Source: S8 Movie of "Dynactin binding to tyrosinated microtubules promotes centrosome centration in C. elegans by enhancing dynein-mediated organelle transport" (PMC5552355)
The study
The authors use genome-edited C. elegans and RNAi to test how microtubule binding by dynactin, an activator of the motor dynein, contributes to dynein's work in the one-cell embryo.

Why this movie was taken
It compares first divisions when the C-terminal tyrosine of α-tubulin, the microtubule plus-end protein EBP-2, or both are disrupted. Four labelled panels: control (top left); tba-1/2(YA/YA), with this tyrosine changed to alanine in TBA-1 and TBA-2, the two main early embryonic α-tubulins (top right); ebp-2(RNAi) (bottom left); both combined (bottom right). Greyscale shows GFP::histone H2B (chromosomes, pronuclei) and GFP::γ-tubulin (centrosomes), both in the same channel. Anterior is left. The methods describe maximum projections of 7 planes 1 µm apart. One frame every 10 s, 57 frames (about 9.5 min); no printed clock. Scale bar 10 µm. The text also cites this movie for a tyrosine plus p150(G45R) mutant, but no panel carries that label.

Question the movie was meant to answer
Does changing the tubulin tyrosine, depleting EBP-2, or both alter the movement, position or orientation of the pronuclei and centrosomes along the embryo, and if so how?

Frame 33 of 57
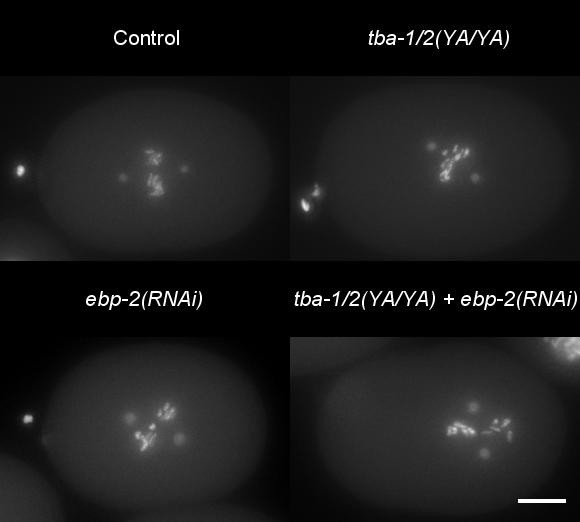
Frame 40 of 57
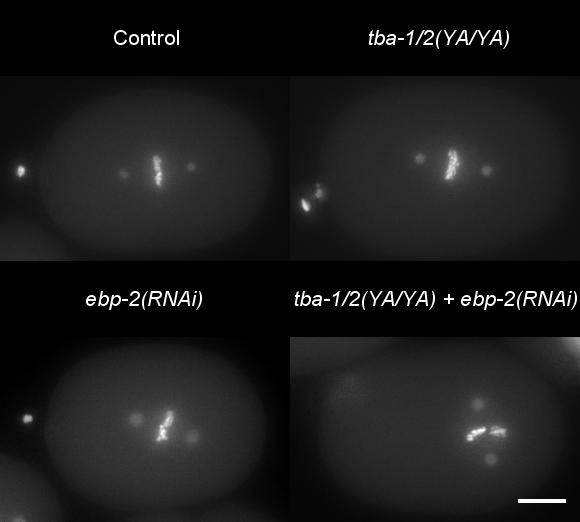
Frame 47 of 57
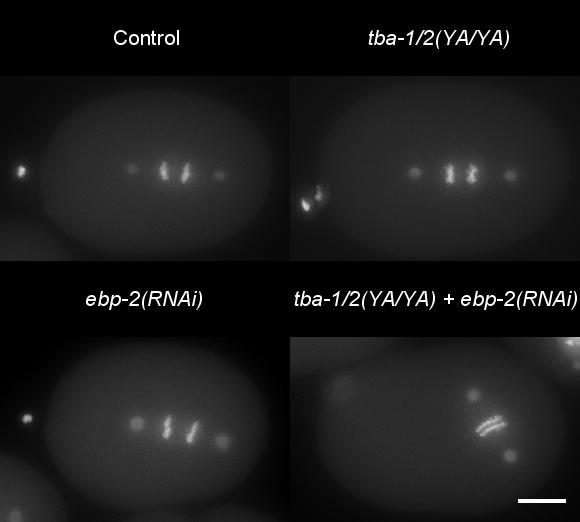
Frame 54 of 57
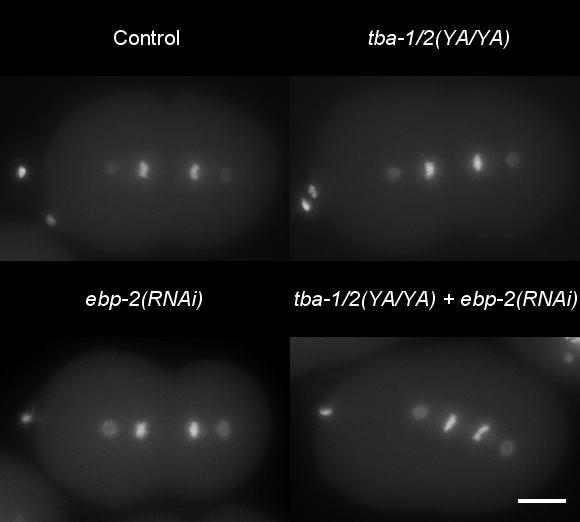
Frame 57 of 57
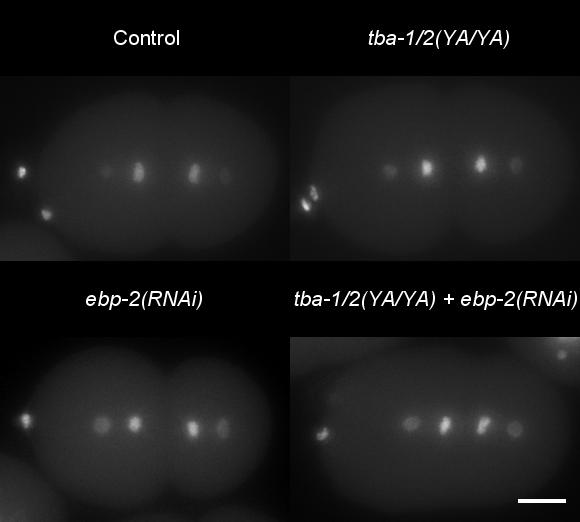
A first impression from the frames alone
Crosswise spindle is rapidly reoriented during anaphase despite nearly absent turning before it. Frames: the spindle barely turns through spindle assembly, then goes from about 31° at frame 47 to about 70° within roughly 50 s and ends near 87°. The posterior centrosome sweeps sideways about as far as control's. Established: cortical dynein pulling rises in anaphase. Inference: anaphase torque may need neither the tubulin tyrosine nor EBP-2, unlike prophase rotation, or the elongating spindle may be steered by cell shape. The abrupt change in competence suggests a difference in force-generating mode, not simply weaker dynein throughout.

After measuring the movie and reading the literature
A sideways spindle swings straight as chromosomes separate
In one worm embryo with altered tubulin tails and reduced EBP-2, the division spindle lay almost crosswise until the chromosomes began to separate, then swung lengthwise within about a minute, briefly swung back, and ended nearly straight.

What cannot be tested comes first. There is one double-perturbation embryo, and no movie removes cortical anchors or rounds the cell in that background. The cause of the swing is therefore inferred.

A C. elegans zygote normally turns its centrosome pair onto the long axis around nuclear envelope breakdown. In the embryo combining tba-1/2(YA/YA) with ebp-2(RNAi), the axis stays near crosswise: 83° at frame 1, still 74° at frame 45. It then turns 57° in 60 s, reaches 17° at frame 51, swings back to 28° at frame 53 and settles at 5°. Separated sisters are first clear at frame 47. The observation is confirmed in 1 of 1 embryos, with one correction: the movement reverses.

It is not an imaging artefact. Pole distance grows smoothly from 13.3 to 21.6 µm, the outline is stable and no frame is spliced during the swing. The polar body turns only about 10° during the main swing, but 19° alongside the final correction, which may be partly cortical or whole-cell rotation.

None of 7 other perturbed embryos remained more than 45° off axis just before sister separation. However, 3 of 5 p150 mutant embryos in S6 and S7 turned about 30° or more in 40 s, before or about when sisters separate. Fast late turning is thus not special to the double, nor confined to anaphase. What is distinctive is its lateness.

A near-crosswise spindle might turn slowly at first simply because it is near balance. Allowing for that geometry, the turning rate still rises about 40-fold at frame 45 (arithmetic on), so torque did increase. Cortical dynein pulling is the likeliest source: the swing-back resembles rocking, peak speed is within control rocking, and final pole positions are near the paper's control values. The paper reports normal cortical dynein after ebp-2(RNAi) and normal rocking in YA/YA, but neither for the double. Shape guidance is not excluded, and RNAi may be incomplete. A difference in force-generating mode is only partly supported.

The source paper places recovery of orientation in prometaphase, with occasional late-misaligned embryos plotted at anaphase onset. For the double it plots only pronuclear position and endosome transport. Nearest other work describes prometaphase correction in nud-2 embryos. What remains new is one undescribed time course. That tyrosine and EBP-2 redundantly support prometaphase recovery is a hypothesis from one embryo.

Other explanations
1. Shape guidance of a lengthening spindle (about 20% as main cause). FOR: all perturbed embryos align as poles separate from about 10 to 15 µm; not excluded. AGAINST: at similar length (about 13.3 µm) angles differ greatly: double 74°, F26L 33°, G45R 28°, ebp-2(RNAi) 4°, though starting angles differ; and the double overshoots and reverses.
2. Geometry of a near-90° start with no change in torque (about 10%). A crosswise spindle sits near an unstable balance, so it should start slowly and then speed up. Test by arithmetic on a check: if torque goes as sin 2θ, ln tan θ should fall at a steady rate. It falls about 0.01 per 10 s in f25-45 and about 0.4 per 10 s in f45-47. Torque therefore did rise, but a weaker form of this rival (asters growing, drag falling) remains.
3. Whole-cell or cortical rotation during furrowing (under 5% for the main swing; perhaps 40% that it contributes after f52). FOR: polar body turns 19° in the same sense then. AGAINST: only about 10° during the 57° swing, with uncertain early localisation.
4. Tilt, projection or splice artefact (under 3%). AGAINST: smooth lengthening, stable outline, no jump frames.

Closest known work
Nearest: PMC5552355 (source; opened). Same: failed rotation with later recovery, and robust cortical pulling, in related mutants. New here: a single double-perturbation embryo that stays crosswise to anaphase and then aligns, with its time course.
PMC5818066 (opened): nud-2 deletion embryos are 46° at NEBD and 7° at anaphase onset, 'corrected during prometaphase'. Same: late correction. Differs: complete before anaphase.
PMC13712525 (opened): C. inopinata shows limited NCC rotation, initial angle 54°; the passages read do not time a correction.
PMC13340844 (opened): zyg-8 mutants misorient in anaphase as cortical pulling peaks, rescued by gpr-1/2(RNAi); opposite outcome.
PMC11194556 (opened): cytokinetic ring rotates whole cells to the long axis; relevant only to the last 20°.
PMC5794175, PMC5053539, PMC2686839 (opened by keyword): nothing matching found. PMC6214656, PMC5071606: abstracts only.
Late alignment of unrotated first spindles is, from memory, a familiar outcome in older C. elegans work; I did not verify a specific paper.

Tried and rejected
A nearest-neighbour automatic track jumped off faint centrosomes and left gaps; replaced by hand seeds with centroid refinement. Late control and ebp-2 points that moved 11-12 px in refinement, and S6 G45R+Δexon 4-5 points that moved 7-13 px, were not used. Polar-body positions before f46 are weak. The double's width could not be measured (panel edge, neighbouring embryo).
Rejected claims: an anaphase-only switch (3 of 5 p150 mutant embryos turn fast before or about sister separation); a speed unique to the double; a steady sin 2θ escape from crosswise (rate rises about 40-fold); 'about 70° within 50 s, ending near 87°' as one smooth swing (it reverses).

